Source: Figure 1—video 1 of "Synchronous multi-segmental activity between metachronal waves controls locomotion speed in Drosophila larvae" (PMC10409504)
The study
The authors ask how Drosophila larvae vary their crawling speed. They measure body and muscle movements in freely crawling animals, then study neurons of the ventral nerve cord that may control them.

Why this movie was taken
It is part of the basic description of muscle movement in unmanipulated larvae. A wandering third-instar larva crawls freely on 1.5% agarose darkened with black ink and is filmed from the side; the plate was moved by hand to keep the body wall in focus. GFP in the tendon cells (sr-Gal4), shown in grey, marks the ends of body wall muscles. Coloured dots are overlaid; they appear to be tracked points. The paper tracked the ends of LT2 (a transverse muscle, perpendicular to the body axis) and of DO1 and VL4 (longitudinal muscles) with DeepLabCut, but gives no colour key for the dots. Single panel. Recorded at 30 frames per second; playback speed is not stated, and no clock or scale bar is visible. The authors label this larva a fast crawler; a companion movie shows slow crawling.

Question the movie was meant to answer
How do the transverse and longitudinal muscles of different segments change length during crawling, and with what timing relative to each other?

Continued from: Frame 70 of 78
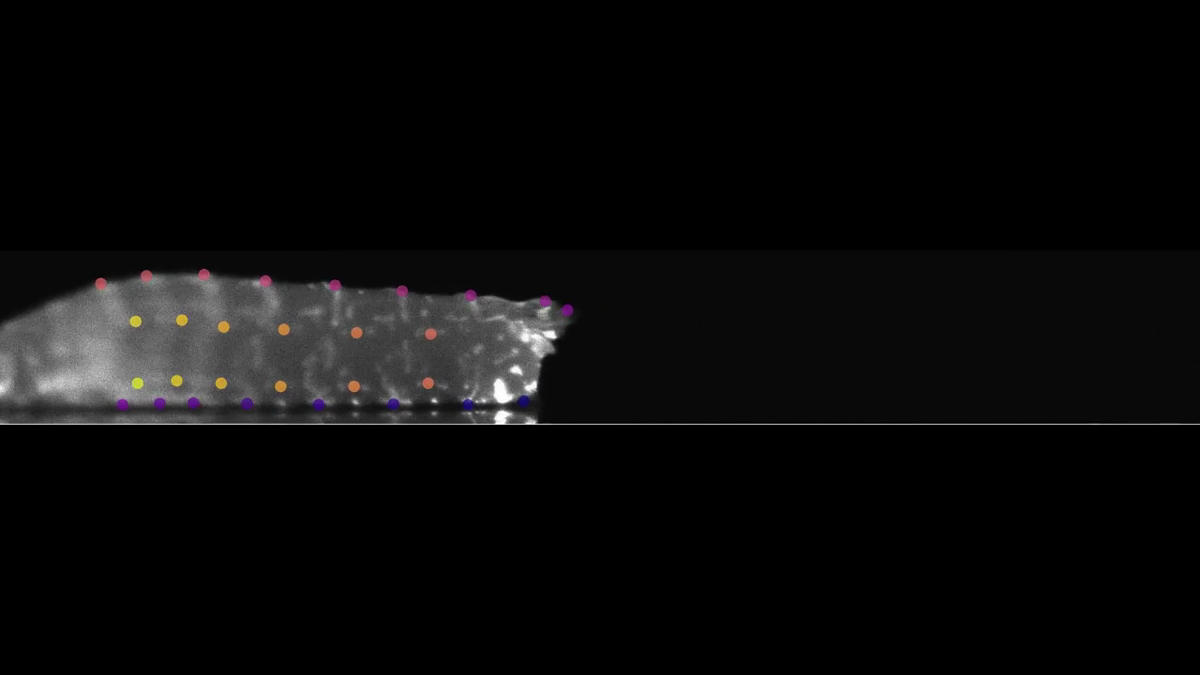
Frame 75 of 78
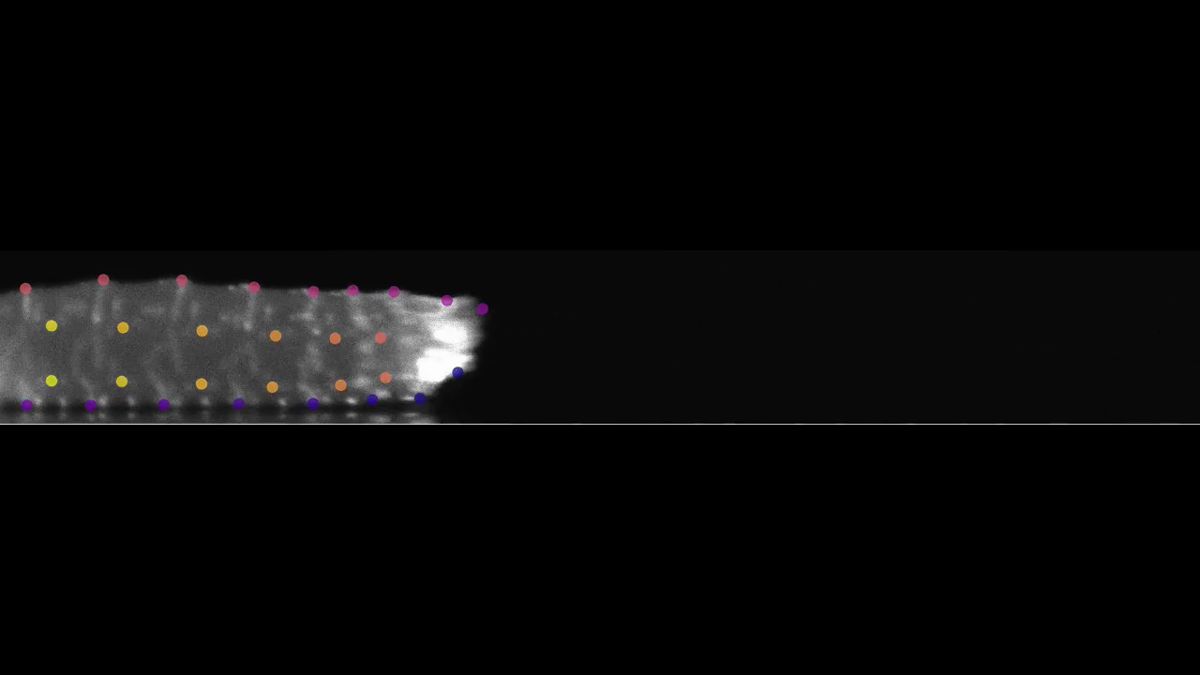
The larva ends one longitudinal wave at the front while the next builds at the tail. Front abdominal muscles relax in order from rear to front, and the foremost ventral segment re-extends to nearly twice its length. The mid-abdomen hardly moves, so it is probably the anchor. Dorsal rear segments shorten first. Their ventral counterparts shorten mostly late, by up to about a third, as the ventral tail lifts off and accelerates to match the dorsal tail. Tail tendon cells crowd into a bright mass, as expected when the cuticle folds. The head is out of view, so its thrust cannot be confirmed.

All presumed LT2 pairs keep narrowing, by about 5–20% and most at the rear. One mid-abdominal pair narrows about 10% at nearly constant segment length, and the two rearmost narrow while their segments shorten. As in every earlier handover, this favours broad, active LT2 contraction bridging successive waves; passive stretch could contribute only where front segments lengthen.

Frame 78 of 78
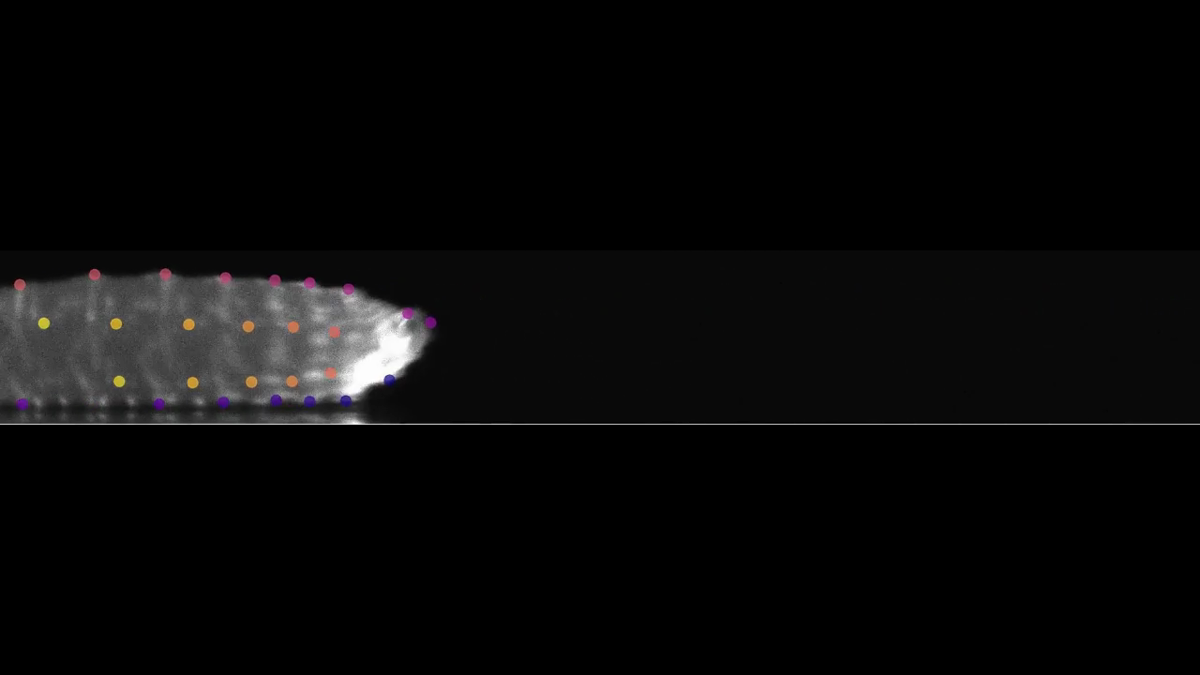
The larva is in the fast swing phase of its final recorded stride. Longitudinal shortening moves from the tail into the mid-abdomen while the front abdomen hardly shifts and probably serves as the anchor. Ventrally, a tracked rear segment shortens first and then holds, the next loses over 40%, and segments ahead shorten progressively less. Dorsal segments there also shorten, and the ventral tail now outpaces the dorsal tail, erasing its earlier lag. The tail dips at the end but is still advancing, so re-planting is not recorded.

The presumed LT2 pairs stop closing and spread by about 9–17% from mid-abdomen to the second-rearmost; the second pair opens by only about 5%, and the foremost loses its lower tracked point. The opening pairs start within about a frame of each other although their segments are at different stages of shortening, so local bulging alone is unlikely. The rearmost changes least although its segment shortens by a quarter. This fifth opening again supports broad LT2 relaxation, delayed at the rear, with fluid pressure possibly helping. LT2 thus appears near-synchronous across segments, whereas longitudinal muscles contract sequentially.

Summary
Each forward stride carries a wave of longitudinal muscle contraction from tail to head between temporary anchors on the agarose. The larva repeats this about every 16 frames of the file. Motion jumps by about two steps at roughly every tenth frame (for example 25–26, 44–45 and 54–55), so recorded moments appear to be missing and the true stride is nearer 18 recorded frames, about 0.6 s at 30 frames per second. At the start of a stride the rear segments shorten while the tail swings forward. In the strides where the head was visible it shot forward during the tail swing (around frames 11–13, 27–29, 43–46 and 58–61), probably pushed partly by displaced fluid. The tail then re-plants, and shortening moves headward while the rear segments re-extend (by about frames 21, 37, 55 and 70). Front segments relax last, packing the thorax against planted mouthparts, as the next wave begins at the tail.

The presumed LT2 muscles shorten broadly during this handover (frames 4–11, 21–27, 37–43, about 53–60 and 68–75) and lengthen during the following wave. The movie ends in a fifth lengthening, at frame 78, with the tail still swinging.

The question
The movie answers this largely for one fast larva. Longitudinal attachments close in sequence from tail to head, about 0.06 s per segment and roughly 11 recorded frames from the rearmost to the foremost tracked segment, with three or four segments short together (frames 11–21, 27–37, 45–55, 60–70). The presumed LT2 pairs instead shorten and re-open within about a frame of each other on average, bridging the end of one wave and the start of the next (frames 4–11, 21–27, 37–43, 55–60, 70–75). The phase between the two types therefore changes along the body. In the mid-abdomen they nearly alternate, but at the rear the LT2 pair is narrowest only a few frames before its segment is shortest, so the two are short together at frames 45 and 60. Narrowing at constant segment length favours active LT2 contraction, but length alone cannot prove it. The companion slow larva shows the same near-synchrony, with LT2 spans shrinking by about 40% and staying short while most abdominal segments are at full length, against about 26% here. The dots' identities are inferred, and two larvae cannot establish how timing varies with speed.

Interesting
1. Dorsal spans shorten about one to two frames (roughly 0.05 s) before ventral ones in most segments, and the dorsal tail starts forward before the ventral tail (frames 21–27, 37–43, 55–60, 70–75), yet both sides re-lengthen almost together. Dorsal muscles may contract earlier, or friction may hold the ventral cuticle. The lag is fairly certain, its cause unknown. Calcium imaging of DO1 and VL4 on agarose of different friction would separate these.

2. Presumed LT2 shortening is about 26% from the third pair to the rearmost but only about 15% in the foremost, and the rearmost pair reopens two to three frames late in the third and fourth strides (frames 45–55, 60–70), less or not at all in the first two. Motor drive may be graded, or body shape, tail folding and side-view projection may exaggerate it. I am moderately sure of the gradient, less of the delay. Recording LT2 calcium with length in three dimensions would test it.

3. Head and tail advance in the same phase around a nearly stationary front or mid-abdomen (frames 43–47, 58–61), but not at matched speed: the head is fastest as it lets go, the tail a few frames later, and the body lengthens by about 6% meanwhile. In other work head and tail are coupled in a piston phase (PMC9199175). Rear contraction may drive the thorax hydrostatically, with mouthpart release gating the thrust. The overlap is clear, the mechanism a guess. Measuring internal pressure, or preventing mouth-hook grip, would test it.

